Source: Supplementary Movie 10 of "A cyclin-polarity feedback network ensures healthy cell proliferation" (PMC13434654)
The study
The authors weaken the binding of two Cdc42 activators, Bem1 and Cdc24, to anionic plasma-membrane lipids in Saccharomyces cerevisiae, and ask how polarity and the cell cycle respond.

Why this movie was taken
To follow the G1 cyclin Cln2 in single living cells. Three panels: A, wild-type control; B and C, bem1-lip cdc24-lip mutant cells that the authors class as having mild (B) and severe (C) polarity defects. Cells were arrested in G1 with alpha-factor, treated with auxin for the last 30 min to degrade the degron-tagged Bem1 (leaving wild-type or mutant Bem1), then released; release is time 0. Green, Cln2-sfGFP at its own locus; magenta, Pus1-mCherry, marking the nucleoplasm; overlap would look white. Fluorescence is a maximum-intensity z-projection from a spinning-disk microscope, apparently over a transmitted-light image. Clocks are hours:minutes, about 10 min per frame; they end at 01:50 (A), 04:40 (B) and 04:50 (C), so A and B seem to hold their last image. Scale bar 5 µm.

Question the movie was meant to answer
When and where in the cell is Cln2 seen after release from G1, and does this differ between control and mutant cells?

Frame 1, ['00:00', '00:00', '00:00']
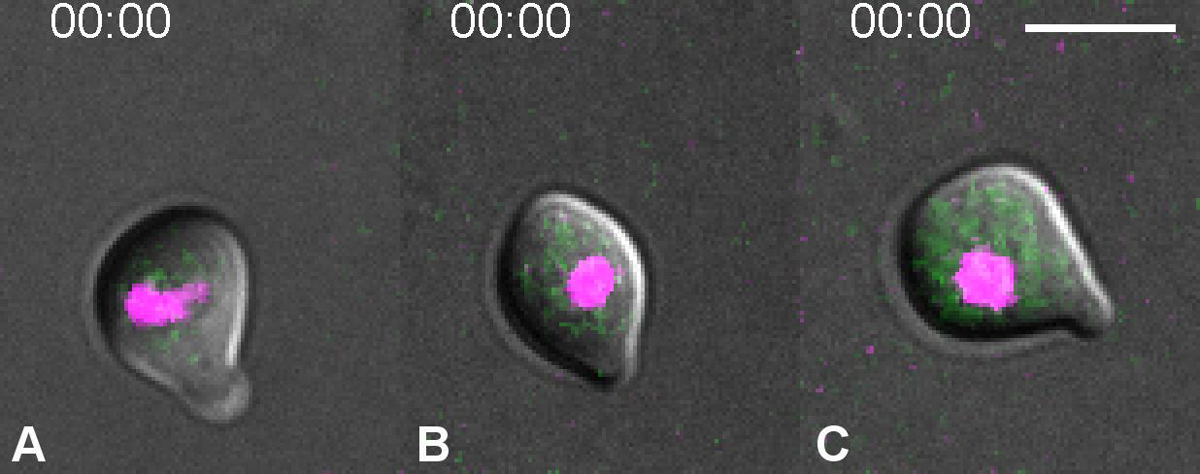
These yeast cells are held at the G1 decision point, just as pheromone is washed away. Normally Cln1 and Cln2 bind the kinase Cdk1, and their own transcription by SBF rises in a positive feedback that commits the cell to division. Cln-Cdk1 also triggers budding: Cdc24 loads Cdc42 with GTP at one patch of membrane, Bem1 holds Cdc24 there and reinforces the patch, and actin and secretion then follow. Alpha-factor blocks this through Far1, which restrains Cln-Cdk1, while pheromone signalling lowers CLN expression and steers Cdc42 into a mating projection. The experiment asks whether Cln2 timing and location change when Bem1 and Cdc24 grip membrane lipids poorly.

All three cells carry the mark of that arrest, a body drawn out to a single pointed projection, with one Pus1-marked nucleus each and no clear new bud. The mutants are pointed too, probably because degron-tagged Bem1 was present for most of the arrest. The small knob on the control's tip is most simply the end of its projection, though an early bud cannot be excluded.

Cln2-sfGFP shows no nuclear or tip enrichment. The faint cytoplasmic speckle, strongest in the severe mutant, may be low-level Cln2 or autofluorescence, and bright Pus1 could hide weak nuclear signal.

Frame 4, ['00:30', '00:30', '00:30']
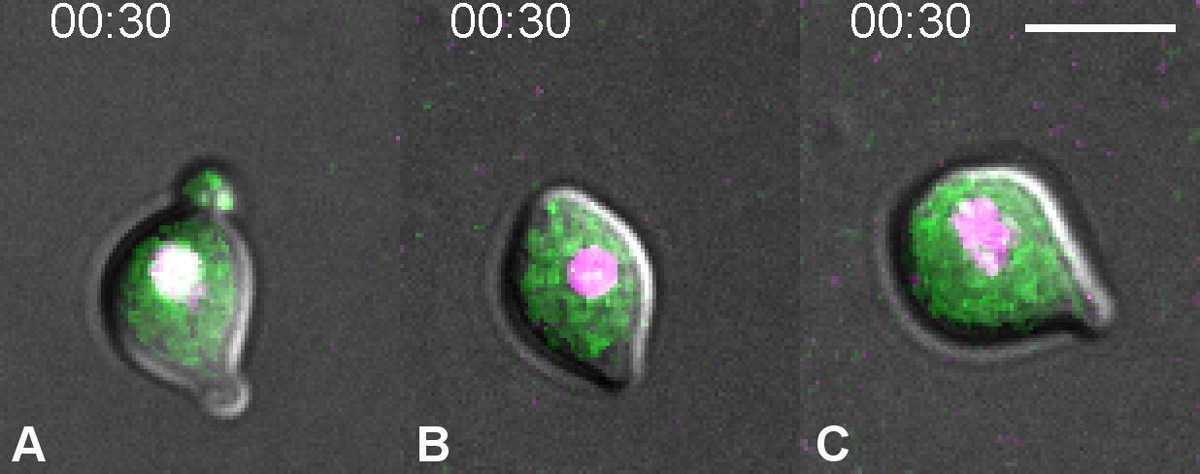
All three cells leave the pheromone block and make Cln2, but only the control gathers it strongly in the nucleus and builds a bud. Cytoplasmic Cln2-sfGFP climbs in both mutants by 20 to 30 min, much as in the control, so clear Cln2 accumulation does not require a bud. This probably reflects loss of Far1 restraint and SBF restarting CLN2 transcription.

In the control, a small bud emerges by 20 min at the end opposite the mating projection, already carrying Cln2, and enlarges by 30 min. The old knob stays as it was, confirming it as the projection's tip. Cdc42 has evidently been polarized at a new site. Over the same 10 min Cln2 rises steeply in the nucleus, to nearly three times the brightest cytoplasm, until it overlaps Pus1 fully. There Cln-Cdk1 is known to inactivate Whi5 and reinforce commitment.

The mild mutant's nucleus also pales, slightly ahead of its cytoplasm, so a little Cln2 may enter it early. The severe mutant's nucleus shows no more Cln2 than the cytoplasm around it, which overlying cytoplasm could explain. Poor nuclear import or retention is possible, or simply delay.

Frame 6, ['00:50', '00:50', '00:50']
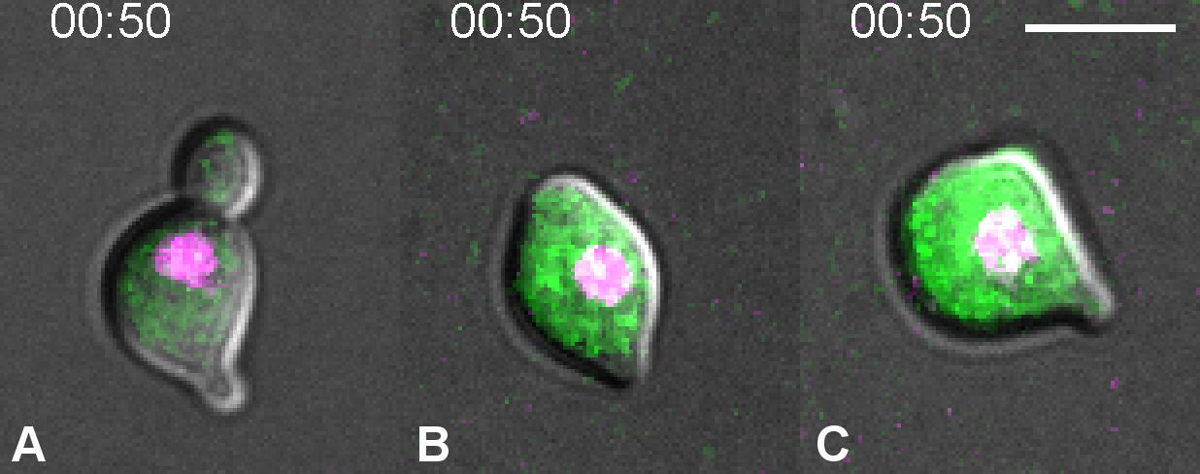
The control has passed its Cln2 peak and is clearing the cyclin, while both mutants keep accumulating it without budding. In the control, the cytoplasm dims first: it has lost about a third of its signal by 00:40, when the nucleus is still strongly loaded. The nucleus then drops steeply to about a third of its peak by 00:50. The bud dims too, even as it becomes about one and a half times wider. Loss from every compartment points to destruction rather than movement between compartments. In wild-type cells, phosphorylated Cln2 is degraded through SCF-Grr1, with a half-life near 10 minutes (PMC2797597), and rising Clb-Cdk1 shuts off SBF, which probably explains this.

Cytoplasmic Cln2 rises further in both mutants. Because Cln2 is short-lived, they must still be making it, degrading it less, or both, so the step that ends the G1 pulse has probably not engaged. Their nuclei pale further but show no more Cln2 than the brightest cytoplasm, leaving delay and weak nuclear accumulation both possible. The severe cell's shoulder, away from its projection, becomes slightly more angular with Cln2 reaching its edge, perhaps weak, broad growth, but no bud.

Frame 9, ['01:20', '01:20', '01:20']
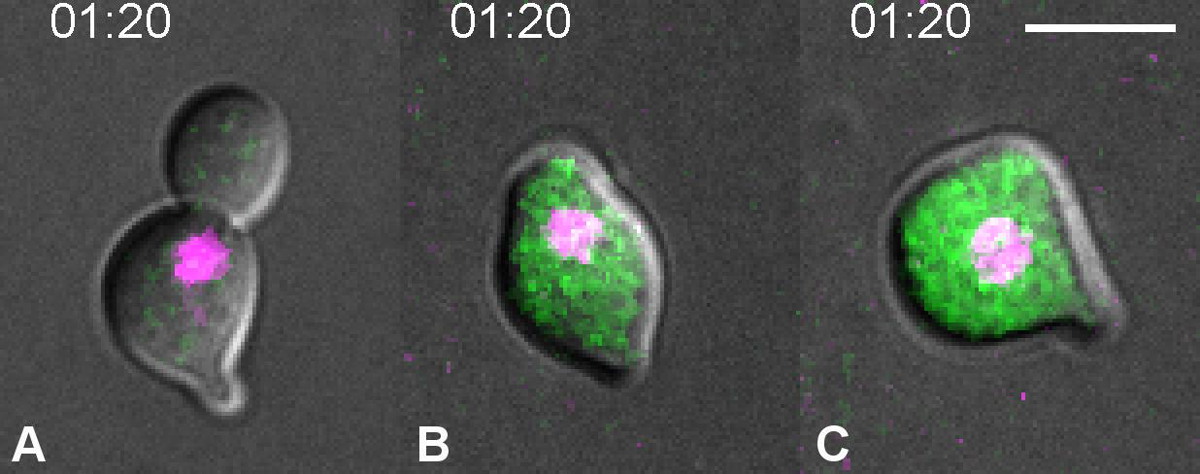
The control has ended its Cln2 pulse and is devoting itself to bud growth, whereas both mutants remain unbudded with high Cln2. In the control, the nucleus is the last place to clear: at 01:00 it still holds about twice the Cln2 of the cytoplasm, and by 01:20 only faint specks remain anywhere while the bud widens steadily. The undivided nucleus sits near the neck, so Cln2 is gone well before nuclear division, consistent with its role in starting the cycle.

The mild mutant now shows its first hint of polarized growth. The end opposite the projection narrows, and by 01:20 its flank is indented, with a little Cln2 reaching the apex. The nucleus had already shifted toward that end by 01:00. Cdc42 may be concentrating there late and over a broad area, but there is no distinct neck yet. Its cytoplasmic Cln2 has fallen by about a third since 00:50, so decline has begun before any bud is visible.

The severe mutant keeps abundant cytoplasmic Cln2, levelling off rather than rising, so synthesis and loss may be near balance. Its shoulder looks rounder again, partly through a focus change, which weakens the earlier suggestion of growth there. Neither mutant shows a control-like nuclear peak, making a brief delay less likely.

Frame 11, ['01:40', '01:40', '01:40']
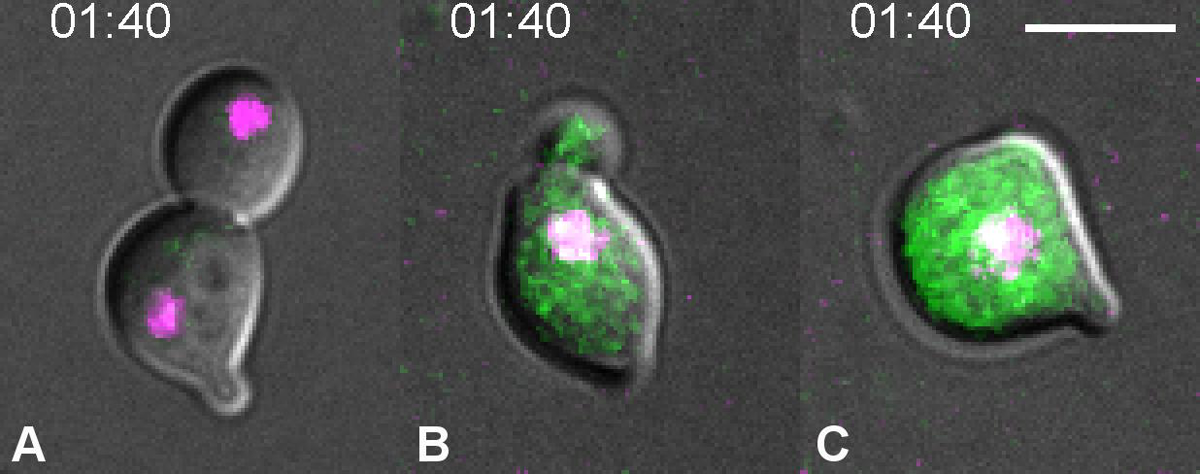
The control completes nuclear division while the mild mutant, about an hour behind it, finally buds. In the control, the Pus1-marked nucleus stretches through the neck by 01:30 and lies as two compact masses, well apart in mother and bud, by 01:40. This indicates anaphase spindle elongation, with almost no Cln2 left.

The mild mutant pushes out a small dome at its narrowed end by 01:30, with Cln2 at its apex, and by 01:40 it is a distinct Cln2-containing bud. This strengthens the idea that Cdc42 had been concentrating there, so weakened lipid binding probably slowed polarization without abolishing it. Its nuclear Cln2 rises by about 30% between 01:20 and 01:40 while the cytoplasm falls, reaching about one and a half times the brightest cytoplasm. Cln2 is therefore concentrating in the nucleus as the bud emerges, as in the control, while the cell as a whole already loses it.

The severe mutant stays unbudded with high cytoplasmic Cln2. Part of its nucleus turns nearly white by 01:40, on the side away from the projection, next to similarly bright cytoplasm. The nucleus as a whole holds no more Cln2 than at about 01:00, so overlying cytoplasm is a likely cause and nuclear entry is unproven.

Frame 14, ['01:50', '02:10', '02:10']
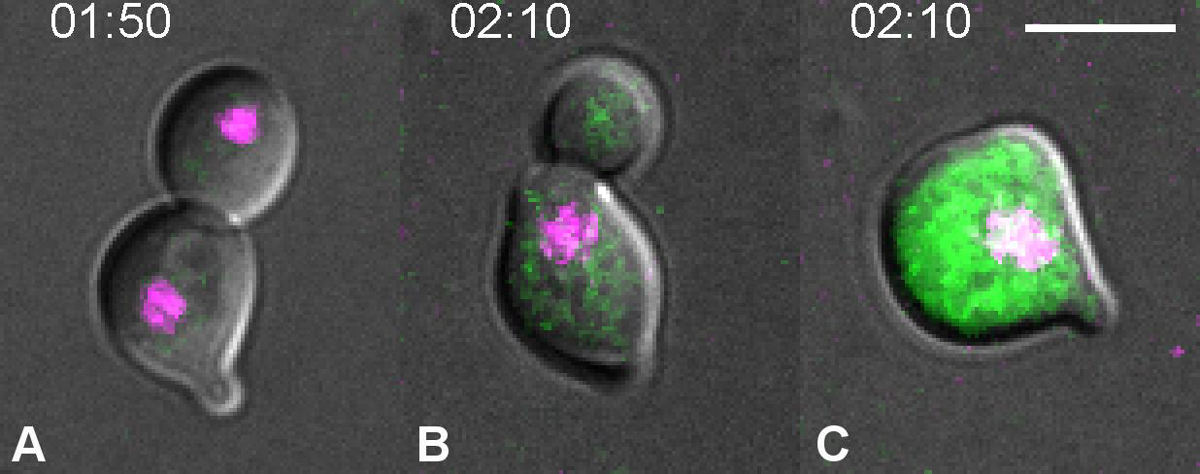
The mild mutant now ends its Cln2 pulse much as the control did, about an hour later, while the severe mutant stays in the high-Cln2 state. In the mild mutant, the whitened nucleus of 01:40 loses over a third of its Cln2 by 01:50, more than half by 02:00, and is nearly Pus1 alone by 02:10. Cytoplasm and bud dim too, even as the bud enlarges and rounds up, so Cln2 is probably being destroyed while its synthesis falls. Once under way, this clearance is about as fast as the control's, halving in under 20 minutes, so the mutant's destruction machinery seems able to work normally. This supports a brief, late nuclear peak around bud emergence and argues against a permanent import defect in this cell. The slow decline began before the bud appeared, but the steep clearance follows it; their timing alone cannot show which drives the other.

The severe mutant remains unbudded, and its cytoplasmic Cln2 rises again by 02:10, so the earlier plateau was not an endpoint. Its nuclear whitening fades by 01:50 and returns at 02:10, always below the brightest cytoplasm. The 01:40 signal was therefore not sustained nuclear entry, and overlying cytoplasm may account for it.

The control's separated nuclei have not visibly changed up to its last image at 01:50.

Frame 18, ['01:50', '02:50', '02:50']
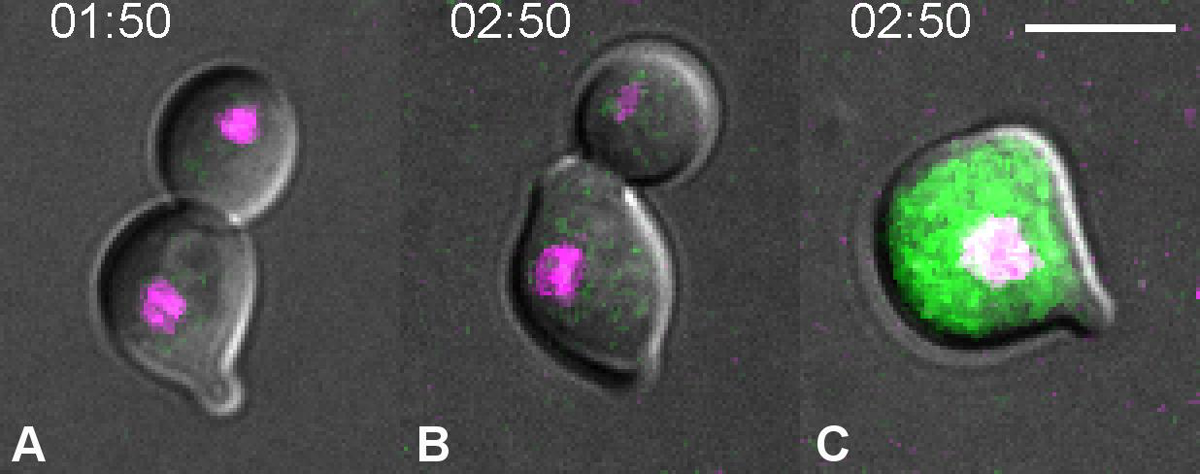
The mild mutant delivers a little nuclear material to its bud roughly an hour after the control divided its nucleus, while the severe mutant stays unbudded and reaches its Cln2 maximum. As the mild mutant's bud grows and its Cln2 fades to faint specks, a small Pus1 mass becomes clear in the bud by 02:40, and the mother nucleus withdraws from the neck by 02:50. Passage through the neck was not caught. The bud's mass carries only about 15% of the mother's Pus1 signal, and the mother nucleus does not shrink, whereas the control's nucleus split into two masses each smaller than the original. Division may therefore be very unequal or incomplete, though part of the bud's nucleus could lie outside the imaged depth. Budding to Pus1 in the bud takes about 70 to 80 minutes, close to the control's 80, so this cell's delay lies mostly before budding.

The severe mutant's cytoplasmic Cln2 peaks at about 02:40. Its nucleus pales from 02:30 to 02:50, more persistently than before, but never exceeds the brightest cytoplasm, and by 02:50 it has moved toward the cell centre, where overlying cytoplasm could add signal. Up to 02:50 the clearance seen in the other two cells has evidently not engaged.

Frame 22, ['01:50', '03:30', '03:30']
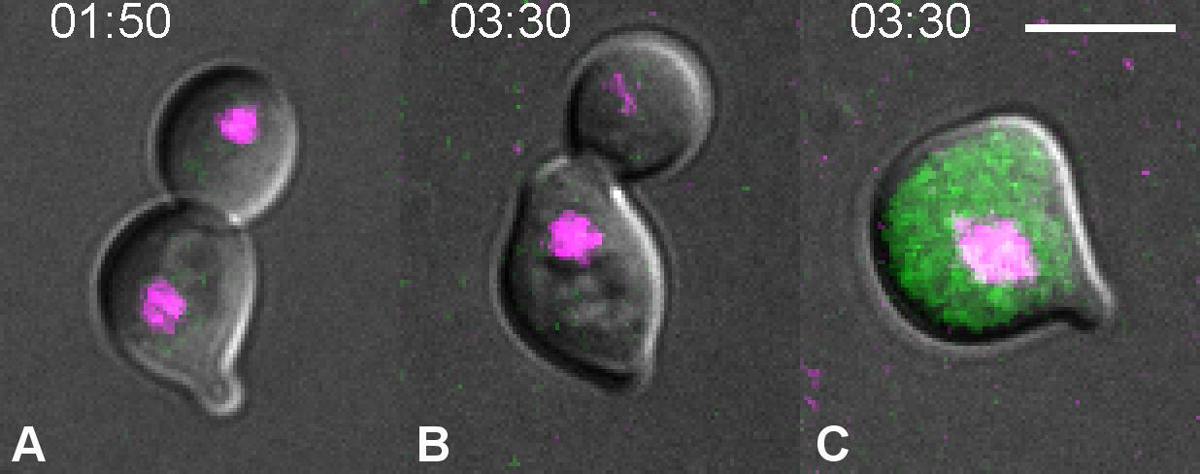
The severe mutant finally begins to lose Cln2 without having budded. Its cytoplasm dims by over 40% between 02:50 and 03:30, and the nucleus follows over the same period, so Cln2 is falling overall, not just leaving the nucleus. The nucleus stays pale at 03:00 to 03:10 while the cytoplasm already dims, which hints at some nuclear Cln2, but it never stands above the brightest cytoplasm. The Pus1-marked nucleus also enlarges by roughly a quarter to a third between 02:20 and 03:10, perhaps because the cell has moved on toward mitosis. Starting Cln2 decline therefore does not strictly require a bud. Proteolysis may be catching up, SBF-driven synthesis falling, or both; rising Clb-Cdk1 could explain the latter. It is not reported here, but in the study's companion movie unbudded cells of this mutant do accumulate Clb2. Bleaching could contribute, although Cln2 rose for hours under the same imaging. The fall is slower than the control's and much Cln2 remains; the nucleus stays undivided.

In the mild mutant, the mother nucleus drifts back toward the neck and vacuole-like compartments become visible beside it. The bud's Pus1 signal thins to an irregular streak, so complete, equal nuclear division remains uncertain. No second Cln2 pulse appears.

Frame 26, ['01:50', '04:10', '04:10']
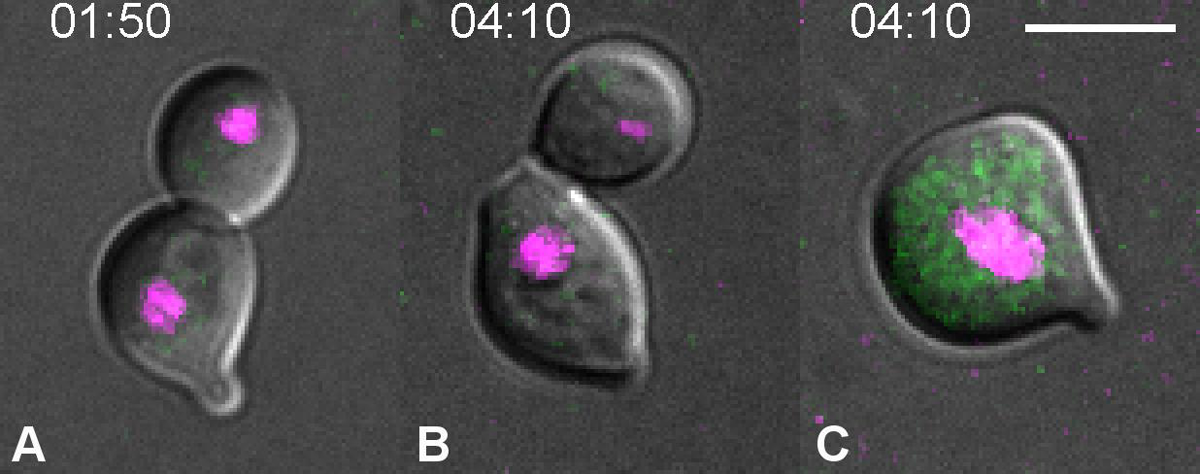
The severe mutant carries its Cln2 decline on without budding, with nucleus and cytoplasm falling together. Its nucleus looks largely Pus1 alone from about 03:50, but its Cln2 keeps pace with the surrounding cytoplasm, which is patchy and at about a quarter of its peak by 04:10. Unlike the control, whose nucleus held Cln2 after its cytoplasm had dimmed, this cell gives no sign of separate nuclear retention. The sustained fall confirms that ending the Cln2 pulse does not strictly require a bud, though it takes about 80 minutes to reach a third of its peak, against about 30 in the control. Slow shutdown of synthesis is one guess, since SCF-Grr1 normally destroys Cln2 within minutes. The nucleus, enlarged since about 03:00, becomes more elongated by 04:10 but remains one mass, so nuclear division is not shown.

In the mild mutant, the bud pivots relative to its mother between 03:40 and 03:50, and a sharp boundary replaces the open neck, suggesting that cytokinesis or septation is finished. The daughter's Pus1 remains scant and variable, ending as a small streak, so equal nuclear inheritance is still unproven. Neither cell body starts a clear new Cln2 pulse.

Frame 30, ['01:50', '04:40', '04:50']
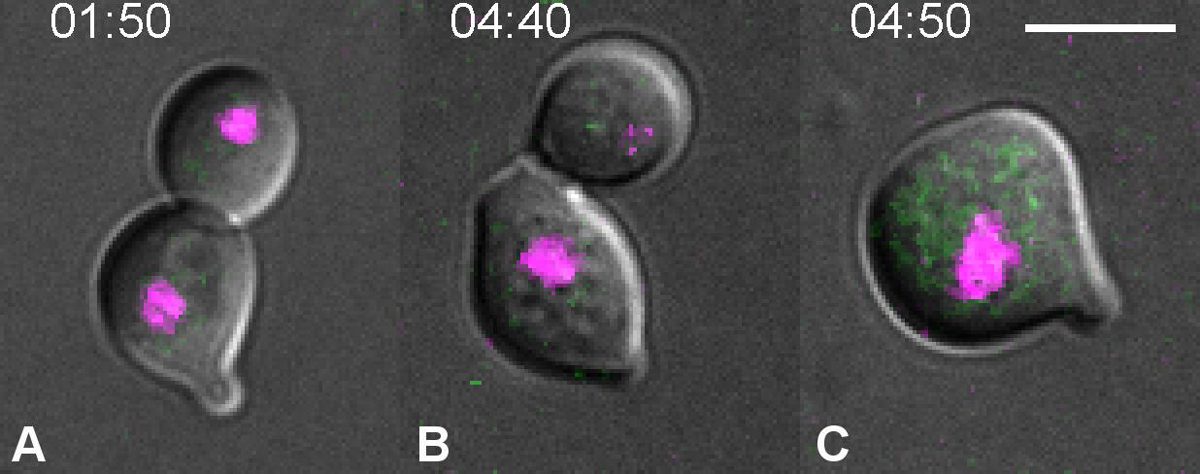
The severe mutant reaches its last image at 04:50 still unbudded, with its Cln2 pulse essentially over. Its cytoplasmic signal thins to scattered patches and by 04:40 to 04:50 is back to about its level at release, while its nucleus is essentially Pus1 alone. The decline has taken about two hours. Slow shutdown of synthesis, inefficient proteolysis or both could explain that.

Its nucleus rounds up by 04:20, then loses about a quarter of its projected area and becomes narrow and irregular by 04:50, always as one mass. The elongation at 04:10 was therefore transient. A spindle pulling or turning within an unbudded cell is possible, and nuclei of this mutant can divide without a bud in the study's companion movies, but no nuclear division is shown here.

In the mild mutant, the daughter's Pus1 breaks into faint dots by 04:40 while the mother's nucleus stays bright, making bleaching alone unlikely and a defective or out-of-range daughter nucleus more plausible. Neither body restarts Cln2.

Across these three cells, Cln2 accumulates without a bud, but its clearance comes later as the polarity defect worsens. A nuclear peak is strong in the control, late in the mild mutant and not demonstrated in the severe one.

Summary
Cln2 normally binds Cdk1, commits a yeast cell to division and helps trigger Cdc42-driven budding; Bem1 and Cdc24 focus active Cdc42 at one membrane site. After release from pheromone arrest, all three cells raised cytoplasmic Cln2 within 20 to 30 min, so accumulation needed no bud. The control budded opposite its mating projection by 00:20, concentrated Cln2 in its nucleus at 00:30 to 00:40, was clearing it by 00:50 and had separated nuclei by 01:40. The mild mutant's mostly cytoplasmic Cln2 peaked near 00:50 and eased before a bud emerged at 01:30 to 01:40. Its nucleus then gathered Cln2 briefly, Cln2 fell steeply by 02:10, and a little Pus1 appeared in the bud by 02:40. The severe mutant never budded. Its cytoplasmic Cln2 rose until about 02:40, then declined in nucleus and cytoplasm together, returning to its release level by about 04:50. Weak lipid binding probably slows polarization, and the end of the Cln2 pulse is delayed with it.

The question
The movie answers this partly. Timing is clear: Cln2 appears early in all three cells, but its pulse lasts roughly one hour in the control, two in the mild mutant and over four in the severe one (compare 00:50, 02:10, 03:30 and 04:50). Location also differs: the control's nucleus reaches nearly three times its brightest cytoplasm at 00:30, the mild mutant's about one and a half times, and only at 01:40. The severe mutant's nucleus never clearly exceeds its cytoplasm after release. Overlying cytoplasm in the projection makes mutant nuclear levels uncertain. A bud is probably not needed for nuclear entry itself: in the study's companion movie, Cln2-24A is prominent in the nucleus of unbudded mutant cells, while Cln2-24D stays mainly cytoplasmic. If these variants block and mimic phosphorylation, as their names suggest, phosphorylation may keep Cln2 out of the nucleus. One cell per class cannot show how general this is, or whether polarity controls Cln2 directly.

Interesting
First, the severe mutant's outline grows by about half without a bud, but nearly all of this happens before about 03:00, while Cln2 falls mostly afterwards. Dilution therefore explains little of the slow fall; slower destruction or continued synthesis is more likely. I am fairly sure of this for projected area, less so for volume. Chasing Cln2 after blocking synthesis would separate the two.

Second, the mild mutant's daughter holds less than a quarter of the mother's Pus1 signal, and the mother nucleus does not shrink when Pus1 appears in the bud. This could mean unequal or incomplete division, a leaky nucleus or a nucleus outside the imaged depth; confidence is low. A histone marker, a nuclear-envelope marker and deeper z-stacks would test it.

Third, the mild mutant buds opposite its projection, as the control does, despite the long delay. Site choice may survive when polarization is slow, but one cell per class makes this tentative. Scoring many cells with a Cdc42-GTP reporter, with and without Rsr1, would test it.

